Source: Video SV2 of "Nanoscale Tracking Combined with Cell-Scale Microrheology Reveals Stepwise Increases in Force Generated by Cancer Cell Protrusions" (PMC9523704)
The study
The authors grow MDA-MB-231 invasive breast cancer cells inside a 3D basement-membrane-based matrix (Matrigel, 8.0 mg/mL). They combine live imaging of protrusions, tracking of fluorescent tracer beads and magnetic measurement of local matrix mechanics to estimate the forces that protrusions exert.

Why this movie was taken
It belongs to the fast imaging (every 6.5-10 s) used to follow protrusion dynamics on a scale of seconds. Left: red fluorescence of the cell, cropped to a protrusion. The orange outline appears to be the edge found by software; the green dot is not explained. Right: a plot of displacement (µm, axis 0-0.5) against time (s, axis 0 to about 180), blank in the first frame. There are 29 frames; the exact interval is not stated for this movie. No scale bar. No drug treatment is mentioned.

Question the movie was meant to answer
How does the position of the protrusion edge change with time when imaged every few seconds?

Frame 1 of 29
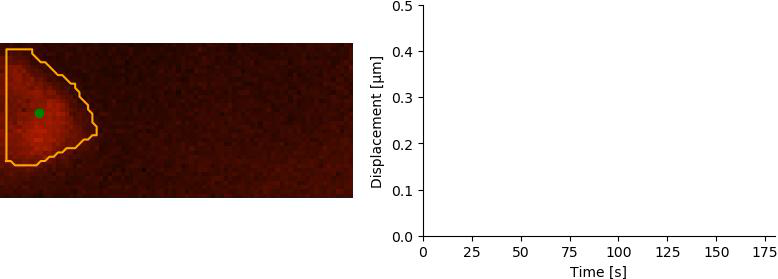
An MDA-MB-231 breast cancer cell holds a short, blunt protrusion in the Matrigel around it, a dense laminin- and collagen IV-rich gel whose mesh is much finer than the cell. In cells like this, growing actin filaments push the membrane outward, while myosin II contraction and membrane tension pull it back, and adhesions pass the force to the matrix. The gel resists partly as a spring and partly as a slow fluid, and the cell can also soften it with proteases. The edge should therefore move by the small, fluctuating balance of these forces, and the experiment follows it every few seconds, on a plot spanning only 0.5 µm and about three minutes. Combined with the matrix mechanics measured separately, such movements let the authors estimate protrusive force.

At the start, the protrusion is a wedge, broad where it joins the cell (cut off by the crop) and narrowing over roughly 9 µm to a single rounded tip. Its fluorescence is strongest in the interior and fades toward the margin, as expected if the cytoplasm thins there, though blur adds to this and the detected edge lies in the dim fringe. The label is unspecified, so it cannot show where actin is. The tracked point sits inside the protrusion, probably at its centroid rather than its tip. With no displacement plotted yet, one frame cannot tell whether the protrusion is extending, retracting or stalled.

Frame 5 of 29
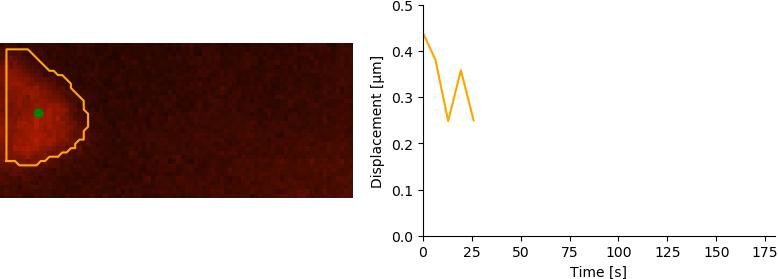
The protrusion retreats slightly toward the cell within about 13 s, then hovers rather than withdrawing further. The plotted displacement falls from 0.44 to 0.25 µm, rebounds to 0.36, and returns to 0.25 at 26 s. The plot moves with the tracked point at the middle of the outlined region, so its early fall of roughly 0.9 µm/min is not the speed of the tip, whose outline jumps by about 0.4 µm at a time, back, out and back again. The narrow end becomes blunter, and the dim fluorescence at the tip drops by nearly a third by 26 s. One flank keeps its place and the opposite flank slips in a little at the first step, so the retreat is small and concentrated toward the front.

Probably actin polymerisation there briefly fell behind retrograde flow, myosin pull or membrane tension, or the displaced gel recoiled elastically; this movie cannot separate these. The rebound could be renewed actin pushing, but each tip step is as small as the outline can resolve at a dim edge, so the single reversal could be detection noise. The plot starts above zero, so its reference is not the first frame's position.

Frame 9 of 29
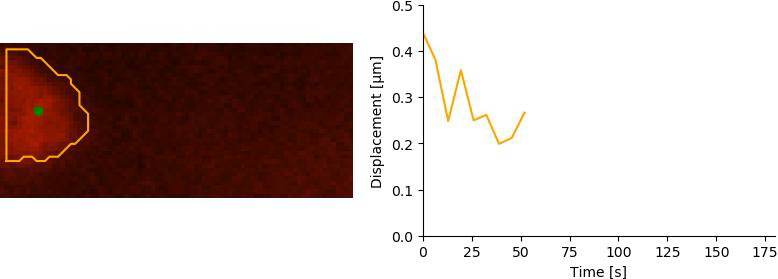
The protrusion now holds its ground: actin-driven pushing, inward pull and the resistance of the gel are probably close to balance, although movement alone cannot reveal the size of the opposing forces. From 26 to 52 s, displacement passes from 0.25 through 0.26, 0.20 and 0.21 to 0.27 µm. The early retreat has slowed and partly reversed, with almost no net change. The tip outline advances briefly by about 0.4 µm, returns and then stays put, while the flanks shift only by similar flickers, so no sustained extension or withdrawal is visible.

The final rise occurs without tip advance but with a small outward shift of the tracked point, which fits a plot that follows the centroid of the outlined region. Flank changes, including actual membrane fluctuations or edge-detection noise, can move that point, so this rise is not good evidence for a new burst of actin assembly.

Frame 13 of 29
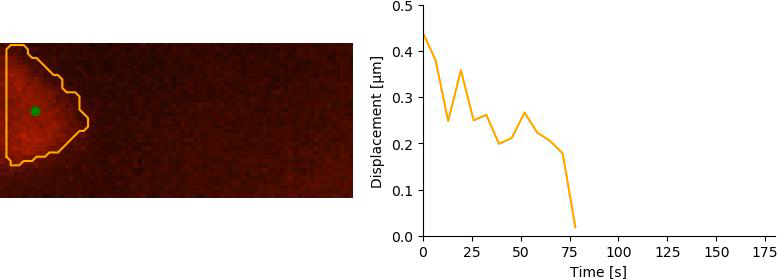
The protrusion gives way along one flank, so the balance of forces there now tips inward. Displacement slips from 0.27 to 0.18 µm between 52 and 71 s, then falls to about 0.02 µm by 78 s, the steepest step so far (roughly 1.5 µm/min). The tip stays where it was while the outline behind it sharpens into a narrower wedge. Fluorescence just behind the tip on that flank falls by almost a third, with its largest drop in the same last step, whereas the opposite flank and the tip barely change. The loss is therefore a one-sided retraction rather than a squeeze from both sides, and it is too local for overall dimming.

Probably cortical myosin II contraction or weakened actin assembly let the gel push this shoulder inward. Total fluorescence in view falls by somewhat under a tenth, as if some cytoplasm went back toward the cell body, though a small focus change could do the same. The tip may be held by adhesion to the matrix, but its dim edge cannot prove that. A steady tip with a falling plot again fits a centroid. The last drop is a single step and the fluorescence shift is smaller than the plotted one, so whether it is sustained remains open.

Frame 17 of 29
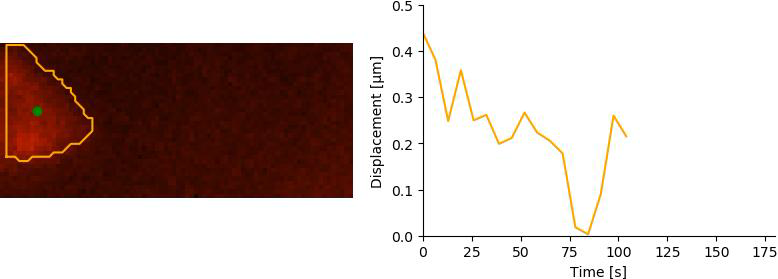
The protrusion pushes its tip outward again while the flank that gave way keeps withdrawing, so the front begins to turn rather than simply to rebound. Displacement bottoms out near zero at about 84 s, climbs to 0.26 µm by 98 s (about 1.2 µm/min), then eases to 0.22 µm, back within its earlier plateau. At the trough the front is rounded and blunt. During recovery the outlined tip moves out in successive steps and the front narrows into a wedge. Dim fluorescence at the tip brightens by about two fifths near 98 s and mostly stays, its faint front standing roughly 0.4 µm further out, which makes the extension more than a flicker of the outline.

Probably actin assembly at the tip regained the upper hand as myosin pull or membrane tension eased, although elastic rebound of the cell and gel could contribute. The bright interior does not follow, so what advanced is a thin leading part. On the retracting flank the outline rounds out for one frame, but the fluorescence beneath it goes on falling and its edge draws in by a further 0.2-0.5 µm. Recovery within 20 s therefore applies to the tip, while the one-sided retraction is not undone.

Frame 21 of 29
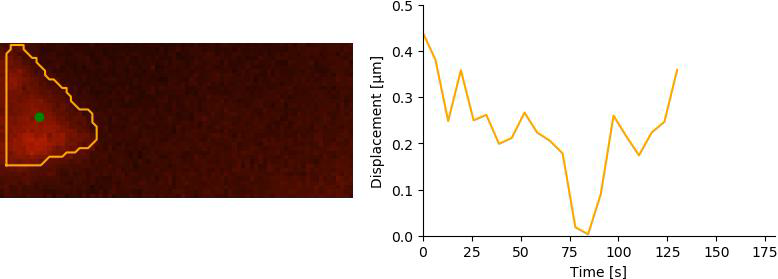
The protrusion swings its front sideways: one flank goes on drawing in while the opposite flank bulges out and the tip shifts with it, so the cell is redistributing its front rather than just regaining length. Fluorescence on the bulging flank rises by about two fifths in 26 s and its edge moves out by roughly 0.9 µm (about 2 µm/min), while the withdrawing flank loses a further sixth. The shift builds steadily from frame to frame, and total fluorescence in view stays nearly constant, as expected if cytoplasm is moving across the front rather than fading.

The plot records only part of this. Displacement eases to about 0.18 µm at 111 s, then climbs to 0.36 µm by 130 s, with the last step the fastest (roughly 1 µm/min), its highest value since 19 s. That step comes with the outline gaining area at the front, but the outlined tip itself only flickers by about 0.4 µm and the fluorescence advances less than the plot. Probably actin assembly and contractile pull became unequal between the two sides, or the gel yields more on one side; a slight rotation of the whole cell could look similar, and none of these is visible here. The plot registers mainly movement along the protrusion and largely misses the larger sideways one.

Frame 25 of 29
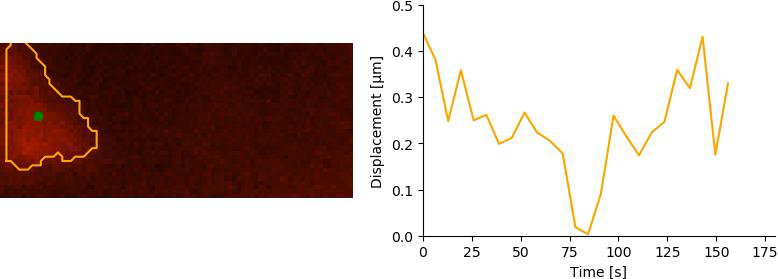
The protrusion keeps turning toward its bulging flank while making little ground along its length. The bulging flank advances by another 0.5-0.8 µm in 26 s, about as fast as a minute earlier the whole plot moved, and its fluorescence rises at nearly every step, while the opposite flank stays drawn in and loses a little more. Probably pushing is still stronger, or the gel still weaker, on one side; a slow rotation of the cell remains possible.

The plot instead shows an abrupt recoil: displacement dips from 0.36 to 0.32 µm, peaks at 0.43 at 143 s, plunges to 0.18 at 150 s (about 2.3 µm/min, the steepest step yet), then rebounds to 0.33. The outlined tip jumps with it, about 0.8 µm back into a blunt front and then part way out. The protrusion's fluorescence hardly takes part: its centre of brightness moves inward by only about 0.02 µm during the plunge, and brightness at the tip changes by only a few per cent. The recoil is therefore mostly the detected outline jumping in the dim fringe, and gives little evidence for a myosin-driven pull or an adhesion slip.

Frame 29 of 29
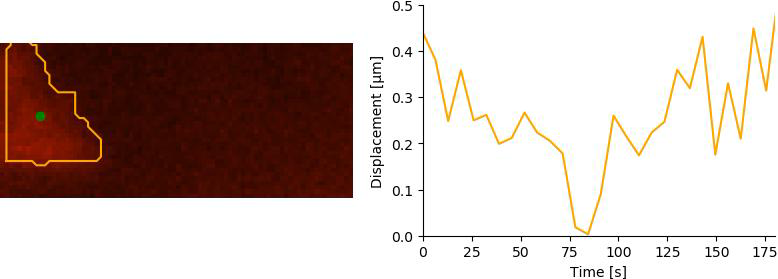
The protrusion ends pointed more toward its bulging flank, which is still growing while the line of the original tip loses signal. Fluorescence on the bulging flank rises by about another fifth in 26 s, and along the former tip it falls by a similar fraction, so cytoplasm is probably still moving sideways into the new front. Total fluorescence in view hardly changes, so the dimmer interior looks more like spreading than simple bleaching. Uneven actin pushing, contraction or gel resistance could each do this, and a rotating cell or drifting focus could contribute; the movie cannot tell them apart.

The plot swings from 0.33 to 0.21, 0.45 and 0.31 µm, then climbs until the end of its time axis cuts it off. The tracked region's position puts the last value near 0.53 µm, only about 0.1 µm above the start, so three minutes bring little net advance along the protrusion. The outlined tip steps out, back and out by about 0.4 µm in time with the last three swings, but the fluorescence shifts smoothly through them, so they are probably mostly edge-detection noise. The outline also becomes unusually straight near the cell base, with fluorescence continuing beyond it, so its drawing in there does not show that the flank retracts.

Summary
An MDA-MB-231 cell holds a short, blunt protrusion, roughly 9 µm long in view, against dense Matrigel. In such cells actin assembly pushes the membrane outward, myosin pull and membrane tension draw it back, and adhesions pass force to a gel that resists partly elastically and partly viscously. Here the protrusion gains little length over 182 s but turns sideways. Displacement falls from 0.44 to 0.25 µm by 13 s, hovers near 0.2-0.3 µm until about 70 s, then drops almost to zero by 84 s as one flank gives way. It returns to 0.26 µm by 98 s as the tip moves out, and ends near 0.53 µm, just beyond the plot's cut-off. The flank that gave way never recovers: its fluorescence falls by more than half from about 60 s to the end, while fluorescence on the opposite flank more than doubles and its edge advances by 1.5-2 µm from about 100 s, with total fluorescence nearly constant. Probably push and pull stay nearly balanced along the protrusion but become unequal across it; actin, myosin, adhesions and gel deformation are not visible.

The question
This movie answers the question partly. Along its length the protrusion neither advances steadily nor stalls: it drifts inward, retracts and recovers within tens of seconds, all within about 0.5 µm. The dip and recovery are clearest (frames 12-16, with the tip still out at frame 17), and the fluorescence shows them too; the early retreat is in frames 1-3. Two things limit the answer. The plot follows the centroid of the outlined region along the protrusion, including its cropped base, so it blends tip movement with shape change and misses the sideways movement, which is several times larger (frames 11-29). Also, the outline lies in a dim fringe and its tip jumps about 0.4 µm or more at a time; the large late swings (frames 23-29) are nearly absent from the fluorescence and are probably mostly detection noise.

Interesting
1. The protrusion retracts on one flank and re-extends its tip within roughly 30-45 s. In another invasive cancer line, invadopodia show fast force oscillations with a period near 43 s (PMC7065877), a similar pace, though one dip here cannot show a rhythm and nothing identifies an invadopodium. It could be a myosin contraction pulse, a pause in actin assembly, or gel recoil. Confidence is fairly high that it is real and low on cause. Imaging F-actin, myosin and nearby beads together, with and without blebbistatin or Arp2/3 inhibition, would test it.

2. The protrusion turns: one flank withdraws from about 60-80 s, and the opposite flank grows from about 100 s to the end. The cell may be steering toward softer gel or pushing unevenly; a rotating cell or focus drift could contribute. MDA-MB-231 cells in nanoporous gels containing basement-membrane matrix can open channels mechanically with protrusions (PMC6175826), so uneven gel yielding is plausible. Confidence is high for the shift in fluorescence and low on cause. 3D imaging with a membrane marker and mechanical mapping on both sides would test it.

3. The plotted fluctuations grow after about 135 s, to more than twice the early step size, but the fluorescence moves no more from frame to frame than before. The interior dims while total fluorescence holds, so the protrusion is probably spreading and its softer edge is harder to detect. Confidence in faster switching between push and pull is low. Fixed cells imaged identically, and re-tracking with several thresholds, would separate these.

